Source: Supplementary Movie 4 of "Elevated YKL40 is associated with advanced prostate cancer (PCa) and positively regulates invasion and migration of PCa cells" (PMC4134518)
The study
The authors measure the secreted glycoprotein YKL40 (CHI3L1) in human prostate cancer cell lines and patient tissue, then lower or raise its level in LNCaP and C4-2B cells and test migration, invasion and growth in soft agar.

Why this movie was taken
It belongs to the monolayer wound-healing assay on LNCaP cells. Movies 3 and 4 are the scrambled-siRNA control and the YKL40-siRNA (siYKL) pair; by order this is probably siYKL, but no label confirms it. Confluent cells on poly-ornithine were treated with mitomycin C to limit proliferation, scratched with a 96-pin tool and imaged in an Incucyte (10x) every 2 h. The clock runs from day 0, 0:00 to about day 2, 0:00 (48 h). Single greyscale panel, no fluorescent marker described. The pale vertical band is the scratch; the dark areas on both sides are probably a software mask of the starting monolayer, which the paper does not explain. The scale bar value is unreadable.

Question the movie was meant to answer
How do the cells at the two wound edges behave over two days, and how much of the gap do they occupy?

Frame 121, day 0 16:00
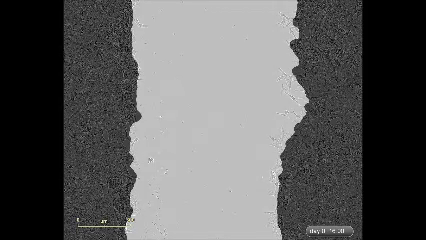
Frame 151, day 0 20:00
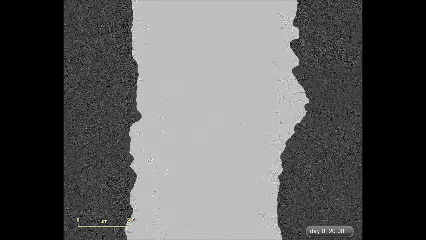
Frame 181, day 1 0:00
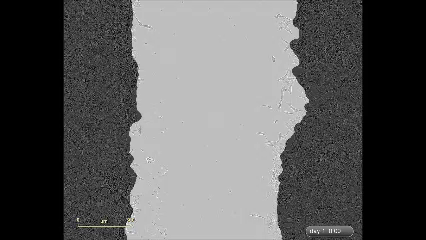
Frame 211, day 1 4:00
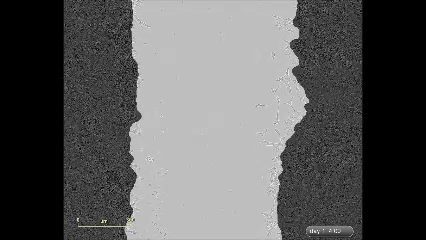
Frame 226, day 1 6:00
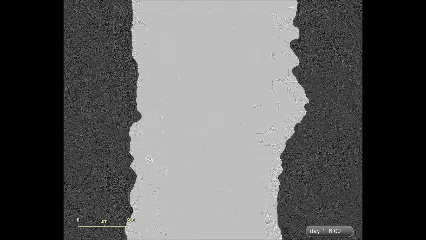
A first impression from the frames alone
The slower front keeps its processes much longer than the faster front. Seen: a spiky process on the upper border of the slow front stays at the same site from about 16:00 to 48 h, lengthening slightly and branching. In contrast, processes on the notched front (lower-border process, slope arm, strand parallel to the recess) are lost or redrawn within a few two-hour steps, yet that front's average reach grows several times more. This qualifies the summary's claim that processes are short-lived in general. Inference: stable anchored processes may go with poor cell-body translocation (neurite-like or over-adherent), and fast adhesion turnover with advance. Alternatively, one site may be reoccupied by successive processes between samples, or only the sparse front allows long tracking.

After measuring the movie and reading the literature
One slow-edge cell strand persists 36 hours
On the slower edge of this scratch one thin cell strand stays in place from about 12 to 48 hours and the edge changes less than the opposite one, but the slower edge was clearly steadier in only 2 of 6 wells, some sites on the fast edge also last more than a day, and nothing shows that anchored strands hold an edge back.

What fails comes first. The slower edge is clearly steadier in 2 of 6 wells (movies 1 and 4); in movies 2, 3, 5 and 6 the difference between sides is indistinguishable from zero. Within single fronts, places with longer persistence do not advance consistently less (11 fronts). Counted strand by strand, lifetimes are not longer on the slow edge. One of the two named slow-edge examples fails: the spindle below the bulge is recognisable only from about 36-38 h. And the fast edge has three sites occupied for 26-36 h.

What holds is narrower. One thin strand on the left edge emerges at 8-12 h, reaches full length by about 24 h, then keeps nearly the same tip position to 48 h while adding a side branch. Adjacent images correlate at 0.81-0.94 and its outline overlaps itself by 0.80 at 16 h, so one structure is more likely than a series of replacements, though two-hour sampling cannot settle it. The left edge as a whole also changes less: 8 h texture correlation 0.77 against 0.31, still 0.77 against 0.30 at matched occupancy. This rests on 51 windows in 6 blocks.

Across 12 fronts in six wells, persistence falls with net advance (rho -0.94, and -0.90 without the two slowest fronts). Most of that is a difference between wells that also differ in cell line and treatment, and among the six remaining LNCaP fronts it drops to -0.66. It is also partly expected, since cells that move less change less. The data fit a front-wide level of motility better than single anchored processes holding back the cells behind them. Adhesion was never imaged or altered, so neither cause is tested.

The behaviour is not shown to be a knockdown effect. A scrambled-control strand stays at one site for about 20 h (movie 3); none was confirmed for the full 36 h. Figure 5B identifies this movie as the siYKL well by its mask outline, and Figure 4 shows knockdown to 0.39 of control protein. The paper scores relative wound density only and, in the passages read, does not treat process lifetime or the two edges.

The nearest opened papers link speed, adhesion and protrusion in single cells. What is left as new is small: two wells in which the two edges of one scratch remodel at different rates. Imaging every 5 min with an adhesion marker over many scratches, scoring both edges, would test it.

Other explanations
1. Anchored, over-adherent processes cause poor translocation (first reader): only the front-level sign agrees; no consistent within-front relation, 4 of 6 wells show no side difference, adhesion not imaged. About 10%.
2. Sampling, density and tracking: the sparse front lets one strand be followed. For: strand lifetimes are not longer on the left; long-occupied sites on the fast front. Against: sparse near-edge windows 0.79 vs 0.35, and occupancy matching leaves 0.77 vs 0.30. About 20%.
3. Serial reoccupation: for the upper strand, r 0.81-0.94 between images and 0.80 overlap at 16 h argue against, but 2 h sampling cannot exclude it; likely for the below-bulge site and several right-hand sites.
4. Stage, mask or codec artefact: specks fixed, strand grows and branches; <3% for the upper strand.
5. siYKL-specific neurite-like behaviour: <5%. The scrambled control (movie 3, left, top border) has a strand at one site from about 28 to 48 h (r to previous 0.86-0.98 from 28 h; 32 vs 48 h 0.75). Another in movie 3 moves (24 vs 48 h 0.27) and one in movie 1 looks long-lived by eye but is not confirmed (24 vs 48 h 0.14; longest track there 14 h). So no control strand matches the full 36 h at one site.

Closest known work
Nearest opened: PMC3414788 (passages). MTLn3/MTC carcinoma cells: fast cells have lower focal-adhesion intensity and more protrusion waves. Same: faster movement goes with livelier edges. Differs: single cells, TIRF, EGF, no scratch.
PMC3086868 (opened passages): keratocyte speed is biphasic in adhesion; at high adhesion cells are slow with large adhesions at stalled edge parts, but also show travelling protrusion waves, so slow and adherent need not mean quiet.
PMC6305394 (opened passages): scratch-assay migration metrics; passages read do not measure process lifetime.
Listing only, not opened: PMC8244869 and PMC5023108 (LNCaP neurite outgrowth and neuroendocrine differentiation); PMC5662575 and PMC7425996 (adhesion and protrusion stability or pseudopod lifetime); PMC9084912 (density and pseudopod interaction).
Left as new: only the comparison of texture persistence between the two edges of a scratch, which differs clearly in 2 of 6 wells. None of 7 searches returned this comparison; that is not proof of absence.

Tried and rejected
Strand lifetimes: no longer survival on the slow side in movie 4, nor in movie 1 (beyond 8 h 0.26 vs 0.25). Process-pixel survival against a shifted-position control: excess survival at 8 h 0.81 left vs 0.45 right in movie 4, but it also gave a gap in movie 3 (0.67/0.45) that the texture test does not (0.36/0.36), so the methods disagree there. Tolerating +/-3 px shifts narrows the movie 4 gap to 0.87 vs 0.63 and raises all values by construction; the 12-front rank stays -0.94. Debris and the rounded cell at lower left were masked; a check predates this and is not relied on. Withdrawn from the first draft: that movies 1 and 3 both carry strands lasting 30 h or more at one site; measurement confirmed only a movie 3 strand for about 20 h. Movie 6 is now counted as showing no side difference. Positive control: the upper strand, visible by eye, is recovered by texture and tracking.

